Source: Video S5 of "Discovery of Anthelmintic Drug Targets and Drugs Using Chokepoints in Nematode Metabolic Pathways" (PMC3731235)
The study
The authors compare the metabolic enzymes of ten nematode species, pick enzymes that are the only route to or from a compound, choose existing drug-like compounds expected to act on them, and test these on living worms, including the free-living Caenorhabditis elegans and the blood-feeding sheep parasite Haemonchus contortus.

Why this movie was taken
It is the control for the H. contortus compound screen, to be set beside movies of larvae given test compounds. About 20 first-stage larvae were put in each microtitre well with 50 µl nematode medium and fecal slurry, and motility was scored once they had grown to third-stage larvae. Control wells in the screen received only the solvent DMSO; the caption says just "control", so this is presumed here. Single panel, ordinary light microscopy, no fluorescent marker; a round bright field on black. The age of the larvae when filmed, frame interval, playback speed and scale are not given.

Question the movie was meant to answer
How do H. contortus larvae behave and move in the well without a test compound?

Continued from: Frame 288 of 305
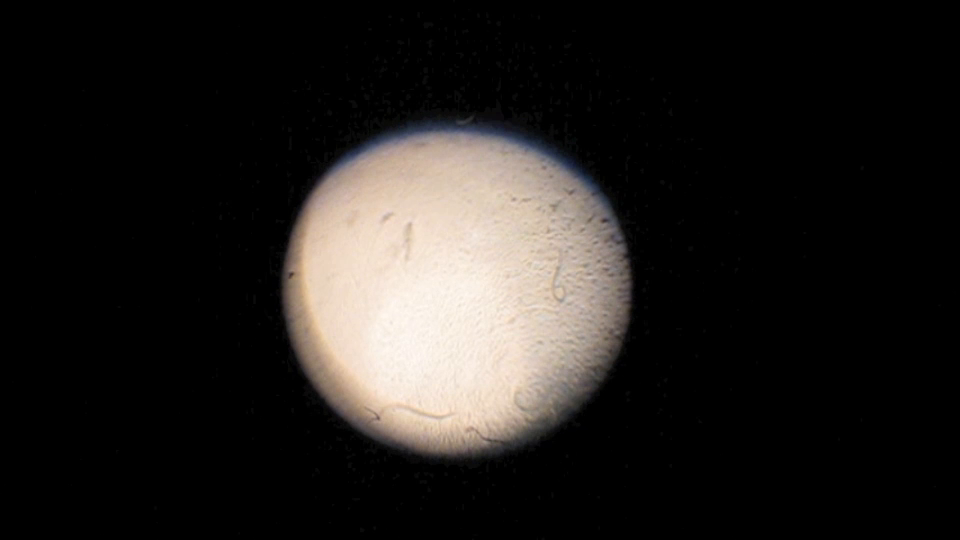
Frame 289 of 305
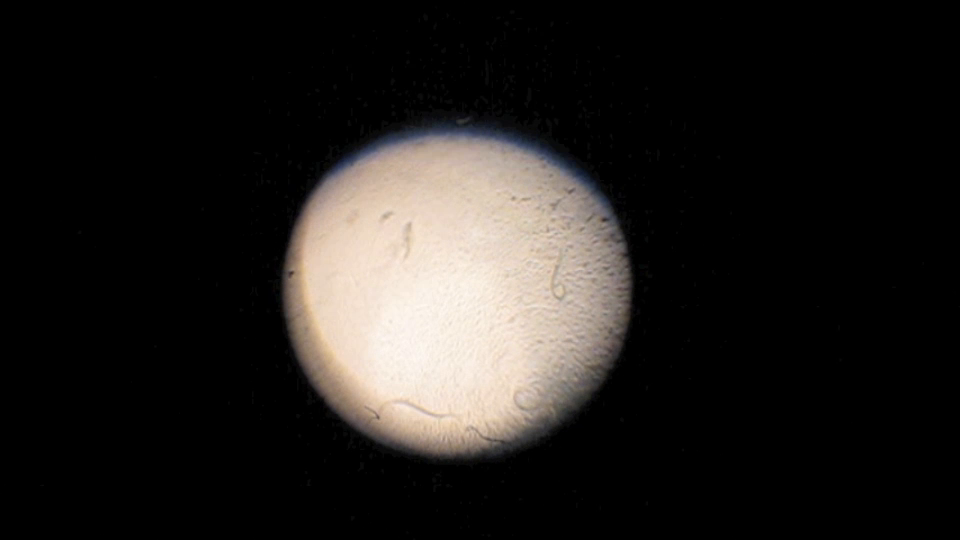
The third larva's bending wave keeps moving toward the end away from the stationary hook. Its hook-side arch grows taller as the last trough of the old U nearly flattens and the far tip drops almost level. Muscle on the outer side of the old U is probably taking over there, while the hook-side stretch is already well into the new bend. This is the third closely spaced view in a row with the same order, which strengthens the hook-side start for this beat, though it still does not identify the head.

The open larva's lower end now curves slightly to one side while its upper part stays almost straight. This may be the start of a local bend, or that end tilting into focus; the step is too small to decide.

The larva beside the slurry keeps its end loop, so contraction there is probably still held. The ring at the slurry's lower edge looks sharper but keeps its shape, more likely a change in image clarity than movement.

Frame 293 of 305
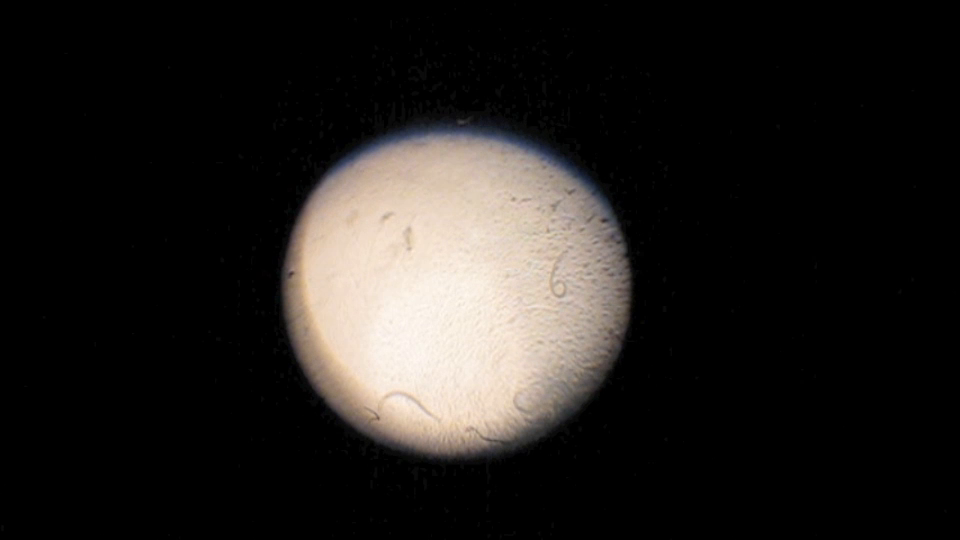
The third larva finishes this reversal as its bending wave reaches the end farther from the stationary hook. That end drops steadily, the last trace of the old U disappears, and the shallow S becomes a single arch. The muscle side that began shortening at the hook end now probably dominates along the whole body. Five closely spaced steps have kept this order, so the hook-side start is secure for this beat.

The open larva's lower end draws up progressively until it ends in a small dark spot, while its upper end stays put. A steady retreat ending in a spot suggests a tip bending toward or away from the viewer and seen nearly end-on, so this favours a bend in depth.

The larva beside the slurry widens its end loop as the adjoining body curves the same way, so one-sided contraction is probably spreading toward mid-body. The ring at the slurry's lower edge fades on one side, probably through loss of focus.

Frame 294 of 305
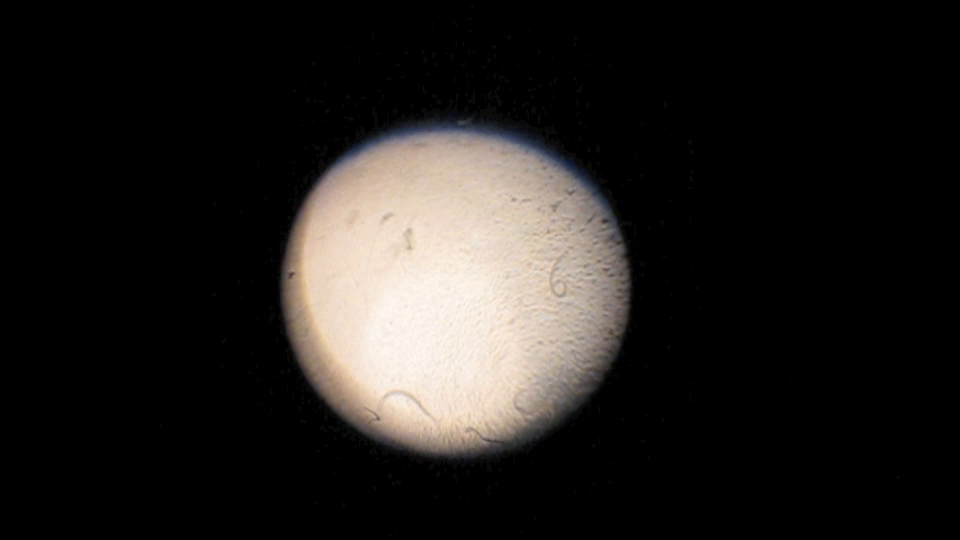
The larvae hold almost the same postures over this very short step, so motor output is best read as continuing contraction rather than a new beat. The third larva keeps its single arch, with its far end at most slightly steeper and drawn in. That would fit the muscle on the inner side still shortening there after the wave's arrival, but the change is close to the frame-to-frame flicker. No opposite bend has begun at the end beside the stationary hook.

The larva beside the slurry keeps its end loop closed, so one-sided contraction is probably still held; the spread toward mid-body I suggested last time goes no farther here. The open larva remains a short profile ending in the dark spot, consistent with a bend or tilt in depth. The ring at the slurry's lower edge is still only partly outlined, probably from poor focus. A pause this brief is no evidence of lost motility.

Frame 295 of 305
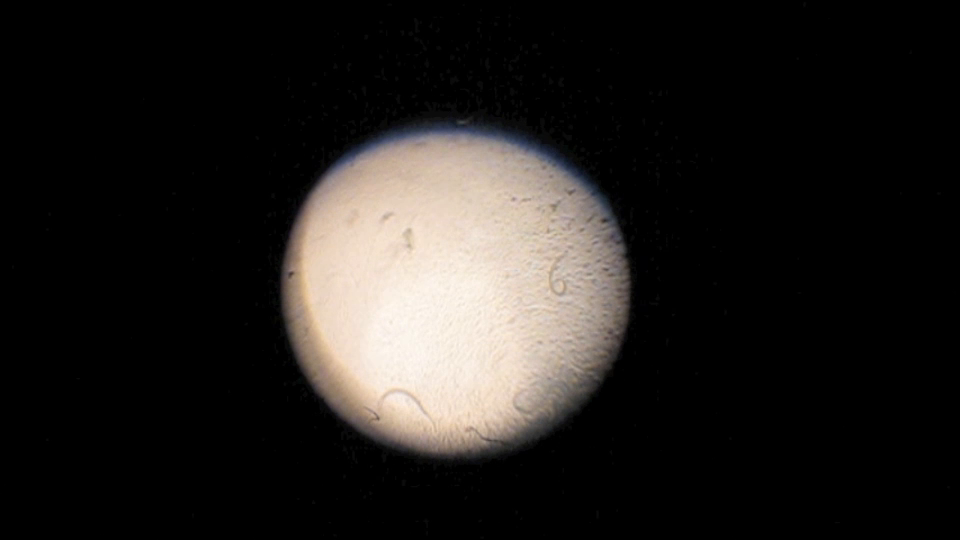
The third larva goes on deepening its arch at the end farther from the stationary hook, so the bending wave has not simply stopped on arrival there. That far end now points down more steeply, while the crest and the hook-side end barely move. Muscle on the inner side of the arch is probably still shortening near the far tip, with the outer side relaxed. This firms up the slight steepening I doubted last time, since it continues the same way and is now clearer. No opposite bend has yet begun at the hook-side end, so the next reversal has not visibly started.

The larva beside the slurry keeps its end loop closed, perhaps drawn in slightly, which fits a continued local hold of contraction. The open larva remains a short profile, its lower dark spot only a little fainter, and the partial ring at the slurry's lower edge is unchanged. Over so short a step, neither shows lost motility.

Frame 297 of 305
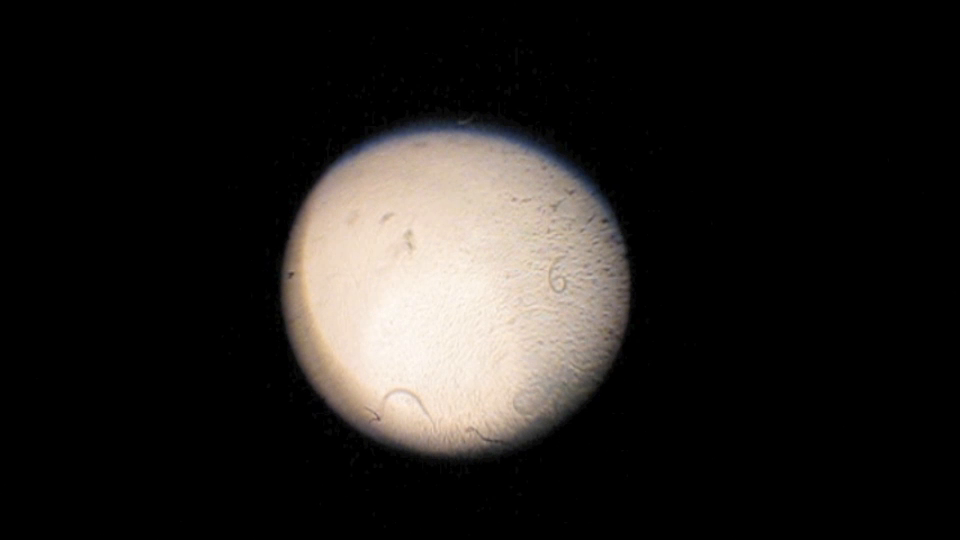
The third larva's arch now moves on from the end beside the stationary hook. The hook-side stretch shifts away from the hook, and its tip, which had curled inward, straightens and points down. The middle of the arch meanwhile curves a little more, while the far end barely moves. Muscle on the inner side is probably already relaxing at the hook-side tip as it goes on shortening nearer mid-body. This fits the bend travelling onward rather than the whole arch tightening. The tip is faint against the hook, so I hold this loosely. No clear opposite bend has appeared, but straightening there is how its earlier reversals began.

The larva beside the slurry pulls its end loop slightly toward its free end, and the loop's tip now lies closer to the body. This firms up the slight drawing in I suspected last time and suggests active contraction there, not just a fixed posture.

The open larva's short profile narrows in the middle as its lower part darkens, which may mean a change of tilt or folding in depth. The partial ring at the slurry's lower edge shows no clear change.

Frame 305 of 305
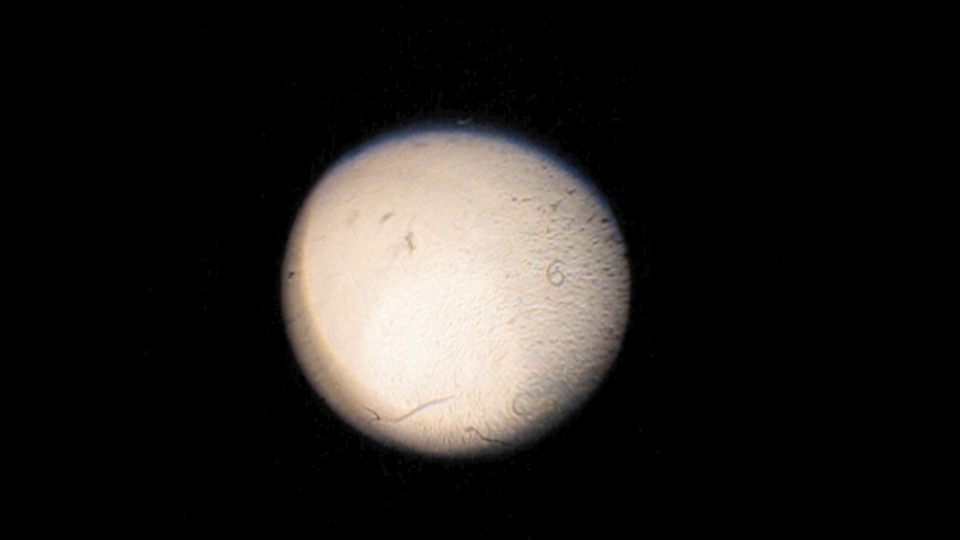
The third larva begins its next reversal, again with the hook-side end leading. That part of the arch opens and reaches back to the stationary hook, the crest shifts toward the far end, and the far end swings up. By the last frame the hook-side stretch curves the opposite way while the outer half keeps a trace of the arch, so opposing muscles are probably active at different points along the body. This is the same order as in its earlier reversals, though head and tail remain unknown.

The larva beside the slurry curls its free end over the closed loop, making a compact coil, so one-sided contraction probably now covers most of its length. The open larva's short profile becomes more slender, perhaps by tilting; it is now only about a quarter of its extended length and too end-on to show whether it still bends. The ring at the slurry's lower edge looks clearer and more open.

The third larva and the one beside the slurry thus finish still bending and coiling, largely in place, which implies working nerves and muscles and a continuing energy supply.

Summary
*H. contortus* larvae bend when muscle shortens on one side of a pressurised body while the other side lengthens. As known from *C. elegans*, motor neurons alternate the sides, and this movement needs ATP. Frames 1-19 show at least three larvae deepening and changing bends while slurry particles stay put. From then on they swing to both sides at independent paces, each within about a body length of where it began. The third larva, beside the hooked mark, takes about 45 frames per cycle at first, holds one long coil (about frames 139-159), then makes a cycle of about 30 frames. The open larva, beside a small particle, takes about 19 frames per cycle (frames 57-95). A dark form at the field's edge, probably another larva, returns about every 14 frames until about frame 131. The larva beside the slurry repeatedly coils and reopens (frames 57, 171, 247, 305). In the third larva the reversals that can be followed pass from its hook-side end toward the other, with bends strongest in the hook-side half. Other larvae coil in and out of focus, one at the slurry's lower edge and one at the dim edge beyond the slurry.

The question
Largely answered for the few larvae in view. Without a test compound, they bend repeatedly to both sides, coil and uncoil, yet hardly travel. The third larva's C-shaped bends have a wavelength of roughly two to three body lengths, like the longer-than-body waves of *C. elegans* swimming in thin fluid [PMC4277086]. Bending had not stopped by the end in the third larva or the one beside the slurry; the open larva had shrunk to an end-on profile, so its final activity is uncertain. For comparison, two long, nearly straight worm-like bodies in the paper's compound 1 movie show no visible movement, while larvae still bend in the compound 2 and compound 7 movies. Only a few of the roughly 20 larvae are visible here, their stage is unreadable, and without a timescale frames cannot be turned into beats per second.

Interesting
1. The third larva sends its bends one way only, through about a dozen reversals, yet stays in place. The direction is clear. If it is swimming forward, the leading end is the head, but that is a guess. Higher magnification to find the head, with tracked particles to show the flow it makes, would test it and show why so little travel results.

2. Larvae hold tight coils, then release them quickly (frames 171, 247). This could be a normal posture in liquid or a response to slurry contact or lamp light. The behaviour is clear, its cause is not. Coil frequency could be compared with and without slurry and at different light levels.

3. The open larva's visible length falls from its full extent (frame 125) to about a quarter of it (frame 305), with recoveries between. Its bending plane probably turns toward the line of sight, or it may be coiling tightly; I favour turning because its outline doubles and its ends leave focus. Either way, a flat view could score an active larva as still. Filming from two angles or through focus would decide.

